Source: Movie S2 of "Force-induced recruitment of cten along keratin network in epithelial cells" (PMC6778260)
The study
The authors pull on cultured epithelial cells with a micrometer-sized glass needle and film how tensin family proteins behave. Tensins reside at focal adhesions and are thought to link integrins to the actin cytoskeleton. The needle is pressed onto a neighbouring "sacrificial" cell and moved slowly away, so strain reaches the cell of interest through cell-cell contacts; the needle does not touch the analysed cell.

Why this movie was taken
It follows tensin 1, the prototypical tensin, before and during stretch. The cells are MDCK (dog kidney epithelial) cells expressing GFP-tagged tensin 1, with no drug or knockout mentioned. Single greyscale panel, labelled "tensin 1"; brightness reports GFP-tensin 1. The needle and any untagged neighbouring cells are not labelled in the frames. Live spinning disk confocal, 40x objective, 37 °C. The printed clock (minutes:seconds) runs from 00:00 to 03:25 over 42 frames, about 5 s apart. No scale bar is shown in the frames supplied.

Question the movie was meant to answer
Does the distribution or intensity of tensin 1 within the cell change when the cell is stretched, and if so, where and when?

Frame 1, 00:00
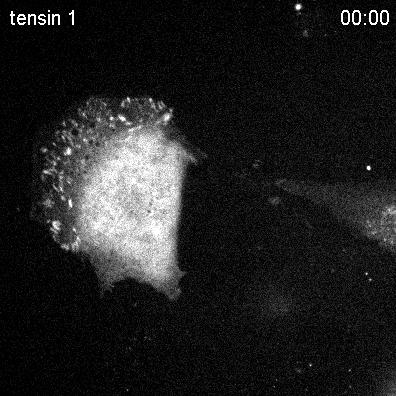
An MDCK epithelial cell holds the substrate through focal adhesions, where integrins bind matrix outside and connect, through adaptors such as talin and tensin 1, to contractile actin inside. From other work, tensin 1 binds β-integrin tails through its PTB domain and actin through other regions, and it exchanges between adhesions and a soluble cytoplasmic pool. Its local amount could therefore shift within seconds to minutes if load changes its binding sites.

Both pools are visible here. GFP-tensin 1 marks many short, separate adhesions in the thin, spread lamella along the cell's rounded side, as expected of a free edge gripping the substrate. The cell body is filled with diffuse signal, strong partly because the cell is thicker there, which could hide adhesions beneath it. The opposite side is straight and almost without puncta, ending in pointed corners. This is probably a taut junction with an untagged neighbour, perhaps the sacrificial cell, though neither that cell nor the needle can be seen. A dimmer tagged cell lies farther off on that side.

The cell appears to be in its resting state, with no sign of imposed strain. The test is whether pulling through the junction gathers tensin 1 at existing adhesions, builds new structures, or leaves its distribution unchanged.

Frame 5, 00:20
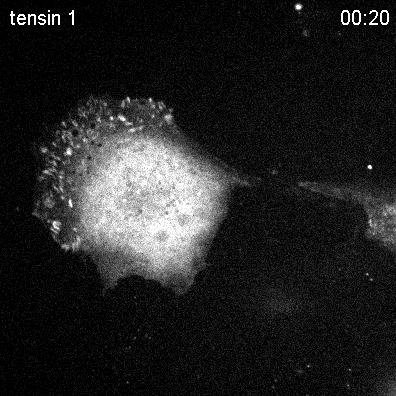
The cell is now being stretched through its junction, while integrin adhesions on the far side hold it in place. The junctional side has not moved at 00:05, then is drawn outward over about 15 s at increasing speed, with roughly half of the extension in the last 5 s. One corner is pulled into a point, lengthening the cell by roughly a third along that line, while the opposite corner follows much less. Small unlabelled inclusions, probably vesicles, move with it, so the cell body itself is deforming. The distant tagged cell's tip is also displaced and its outline reshaped, supporting the idea that an untagged cell between them carries the load. The thin free margin beyond the adhesions slips back only about 1% of the cell's length, so almost none of the pull shows there as bulk sliding.

Tensin 1 has not yet visibly responded. The lamellar adhesions keep their positions and approximate brightness, and no new structures appear in the diffuse pool. The adhesions evidently resist the pull, probably through actin linking them to the junction. If tensin 1 recruitment depends on strain, it must lag the deformation or need more of it, though the bright cell body could hide small early assemblies.

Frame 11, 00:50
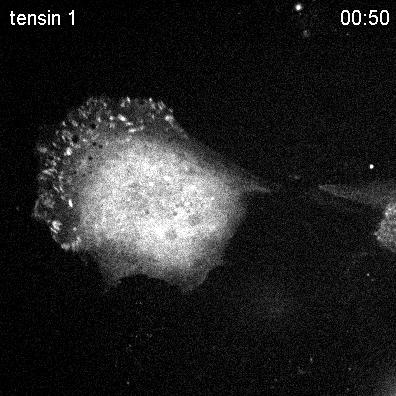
The cell keeps lengthening under the pull, quickly at first and then more slowly, while its far-side adhesions hold their positions. The pulled corner sharpens into a drawn-out point and the cell body follows gradually, so strain is spreading from the junction into the interior. The distant tagged cell moves in the same direction, mostly early on, consistent with a slowing pull.

Tensin 1 may be starting to respond locally, about 20 s after the pull began. From about 00:30 a faint thin line of it extends from the lamellar adhesion nearest the pulled side along the straightened edge. It lies roughly along the pull, so it could be tensin 1 on a loaded actin bundle or simply a tightened, folded edge. A few small spots also stand out within the cell body, but they barely exceed the noise. Lamellar adhesions do not brighten. The diffuse pool looks somewhat dimmer at any one place, but the cell now covers more area and its total signal in the imaged slice is unchanged since 00:20. The body is therefore probably spreading and thinning, without measurable loss of tensin 1 or bleaching.

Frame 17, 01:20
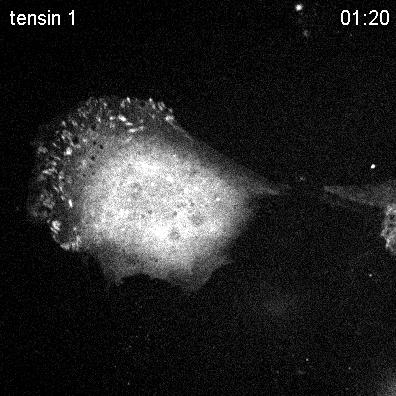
The cell continues to stretch, but slowly. The pulled tip creeps outward along with the distant tagged cell, and inclusions nearer the tip move farther than those deeper inside, so the cytoplasm is being extended along the pull. The lamellar adhesions still hold their positions and show no clear gain in tensin 1.

The thin tensin 1 line running from the adhesion nearest the pulled side has persisted and looks somewhat sharper and longer. This favours a real, loaded structure, probably an edge actin bundle anchored at that adhesion, although a tightened membrane edge remains possible. One small spot in the cell body also persists, but it travels with the cytoplasm, so it is not a substrate-fixed adhesion. It could be a vesicle, an aggregate or an assembly on actin.

On the far free side, a faint rim now lies slightly beyond the outermost adhesions, probably a modest lamellipodial advance. The diffuse pool shows no obvious further loss, so any tensin 1 redistribution is still small and local.

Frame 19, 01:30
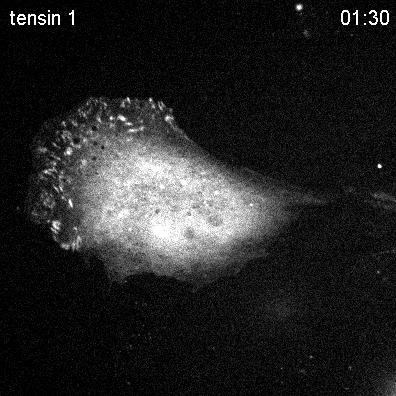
The pull on the junction has resumed, and the cell has entered a second, faster phase of stretching. It began between 01:20 and 01:25: the pulled tip made two large, similar advances in successive 5 s intervals after creeping for half a minute, and together they lengthen the cell by about a quarter of its resting length. The distant tagged cell is carried the same way, so the earlier slowing was not the end of loading. The spot near the tip moves nearly twice as far as inclusions deeper in the body, while the lamellar adhesions stay put: the cell is being strained between anchor and junction, not dragged. The trailing corner of the lower margin holds and the point in its middle barely moves while the corner nearest the pull is drawn away, suggesting substrate attachments there with little visible tensin 1.

The tensin 1 line at the edge adhesion remains and stands out as that margin curves inward, as expected of a tensed edge bundle, though a fold is still possible. Spots in the body remain close to the noise; they could be early assemblies, or existing spots exposed as the cell thins. Adhesions show no clear brightening.

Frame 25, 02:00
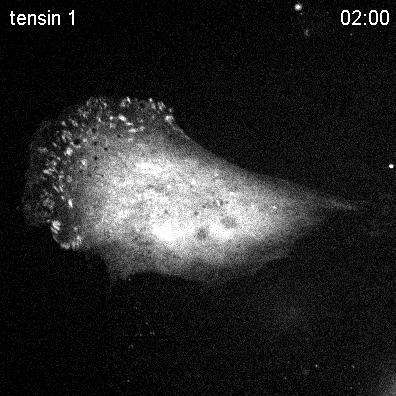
The cell keeps yielding to the junctional pull, but this second phase decelerates: most of the tip's advance comes in the first 15 s, and later steps are small. The distant tagged cell has been carried out of view. Displacement falls steadily from the tip, through the spot behind it and the deeper inclusions, to almost none at the lamellar adhesions, so strain is distributed through the body rather than confined to the junction. The trailing corner of the lower margin holds, but the middle point flattens and shifts toward the pull, so its attachment was weaker than I suggested.

Tensin 1 still shows no clear gain at the lamellar adhesions, and its edge line persists without obvious growth. A short, elongated spot beside small inclusions becomes distinct in the body and moves with the cytoplasm; it could be an early assembly or a vesicle coming into focus.

Opposite the pull, the thin rim advances further beyond the adhesions. This is probably actin-driven protrusion, though it need not be caused by stretch.

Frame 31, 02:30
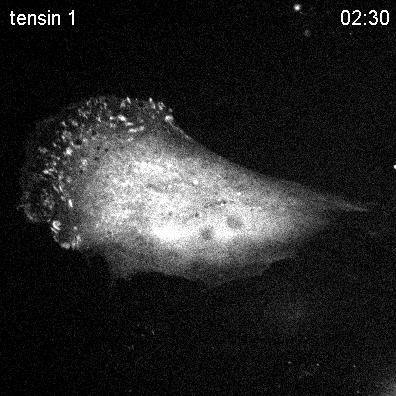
The cell continues to yield slowly to the junctional pull. Its tip lengthens in small steps as a narrowing, drawn-out point, perhaps a folded edge or actin-rich tether. Larger inclusions deep in the body shift less than the tip, while the lamellar adhesions remain fixed, so the same strain gradient persists. Small inclusions in mid-body now line up roughly along the pull, as expected if the cytoplasm around them is being sheared or elongated.

Tensin 1 still does not visibly build up at existing adhesions. Its line at the edge adhesion persists and may be slightly more distinct. The spot near the tip fades after about 02:15, and the elongated spot beside the inclusions becomes less distinct. These now look more like vesicles or aggregates drifting through focus than growing assemblies, although two or so other body spots persist and move with the cytoplasm.

Opposite the pull, the thin rim spreads a little farther, so protrusion continues under sustained stretch.

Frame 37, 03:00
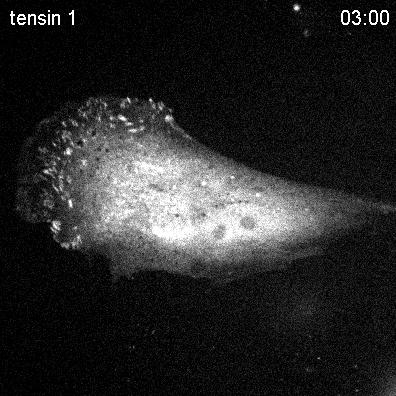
The cell is pulled into a third stretch step, and the load reaches its tip before its body. The tip jumps forward by 02:45 while the deep inclusions have barely moved; the body then lengthens abruptly by 02:50 and slows again. The tip passes out of view, while the lamellar adhesions hold fast and the lower margin flattens further. Two small tensin 1 spots in the body move apart by about a fifth along the pull, showing local extension of the cytoplasm. The two large inclusions nearby keep their spacing and shift together while the line between them turns toward the pull, so they may belong to something stiffer. They could be nucleoli in a nucleus, but the tensin 1 signal around them is as bright as in the cytoplasm, which is unexpected if the large tagged protein is kept out of the nucleus.

Tensin 1 may now be changing in the body, where two or three spots become clearer, one of them sharply from 02:45. They travel with the cytoplasm, so they are not anchored adhesions; they could be assemblies on strained actin, tensin 1 condensates, or vesicles and aggregates better exposed as the cell thins or focus shifts. The tensin 1 line at the edge adhesion persists, but existing adhesions show no clear gain. The opposite rim keeps advancing slightly, suggesting protrusion tolerates the added load.

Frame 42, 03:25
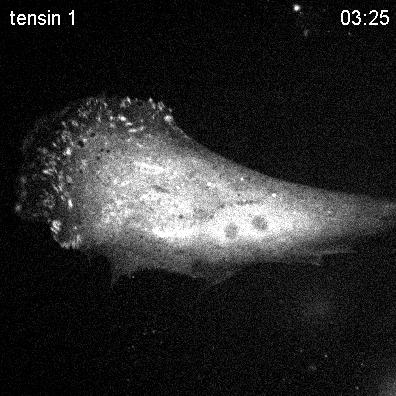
The cell is pulled once more, by a smaller fourth step, and then settles into creep. The paired large inclusions, almost still at 03:00, jump by 03:05 and then advance by ever smaller amounts, as expected of a viscoelastic cytoplasm settling against fixed adhesions, or of a pull that stops. They keep their spacing, whereas the two body spots separate by roughly another fifth, so the softer cytoplasm around them extends more. The lower margin pulls into concave arcs between drawn-out points, probably retraction fibres left at residual attachments.

Tensin 1 remains mainly in lamellar adhesions and the diffuse pool. Another body spot becomes distinct nearer the tip by 03:15, but it drifts and then dims, so a vesicle, aggregate or condensate is likelier than a fixed assembly. In U2OS cells GFP-tensin 1 forms mobile cytoplasmic condensates (PMC13396368). The edge line persists undimmed. A short streak along the pull, fixed in place over the body, stands out more, but mainly because the cytoplasm around it dims. On the opposite rim, a few puncta appear at the outer edge and may be nascent adhesions or ruffles; the brightest sits on a speck that lay outside the cell from the start.

Over 3 min of large strain, tensin 1 therefore shows no clear recruitment to existing adhesions or an internal network, although the bright body could conceal small changes.

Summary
The MDCK cell works as a load-bearing chain: a junction transmits the neighbour's pull, the cytoplasm and probably actin carry it across the body, and integrin adhesions anchor the far side. At 00:00 GFP-tensin 1 marks lamellar adhesions and a large diffuse pool. From about 00:10 the junctional side is drawn out, then extension slows toward 01:20. A second fast phase starts by 01:25 and slows by 02:00–02:30. A third step reaches the tip by 02:45 and the body by 02:50; a smaller fourth follows by 03:05 and settles into creep by 03:25. The cell is then at least twice its original length along the pull, and its tip is out of view.

The adhesions stay put while displacement rises toward the tip, so the cell is strained rather than dragged. Slow creep between steps fits a viscoelastic body, although needle motion is not shown and could set the pace. Away from the pull, the thin free margin slips back very slightly at first, then spreads beyond the adhesions from about 01:10.

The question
Tensin 1 shows no clear redistribution on stretch. Across about 46 lamellar adhesions, mean tensin 1 contrast stays within about 10% throughout, with no jump at any stretch step, although a few individual adhesions fade or appear. The total signal in the imaged slice rises as the cell spreads, so there is no sign of bleaching or of the diffuse pool emptying. Candidate changes are small: a thin line at the edge adhesion that appears by about 00:30 and lasts to the end, mobile body spots clearer from about 02:00, and a fixed streak over the body that sharpens mainly as its surroundings dim. These could instead reflect tightened edges, vesicles, condensates, thinning or focus.

Companion movies show what recruitment would look like. Under a similar pull, the family member cten gathers into long fibres along the strain within about 10 s of deformation, while tensin 1 gains no such fibres here in over 3 min. The movie therefore argues against large recruitment of tensin 1, in one cell. Small or slower changes remain possible because the body is bright, and there is no volume, actin or unstretched control here.

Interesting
1. Part of the cell body may be stiffer than the rest. From 00:50 to 03:25 two large inclusions change their spacing by only about 5–10% while two nearby spots separate by about two thirds between 02:00 and the end; the line between the inclusions turns toward the pull. They could be nucleoli, but tensin 1 signal around them is bright, whereas nuclei are dark in the companion cten movies, so large vacuoles are also possible. Good confidence in the motion, low in identity. Test: DNA and nucleolar markers, then lamin depletion.

2. The free edge advances under load, from about 01:10, and carries puncta outside the old adhesions at 03:25. Strain might favour protrusion, or the edge may simply be cycling. The brightest punctum formed over a speck present from the start, so it may be the edge covering debris or an adhesion built on it. Fairly sure of the advance, unsure of the cause. Test: unstretched controls, Arp2/3 or Rac inhibition, and paxillin imaging for nascent adhesions.

3. The lower margin holds at points and draws into thin processes, with little visible tensin 1. These could be retraction fibres on tensin 1-poor adhesions, or remaining cell-cell contacts. Moderate confidence in attachment, low in type. Test: image integrin, E-cadherin and a membrane marker, with TIRF at the substrate.

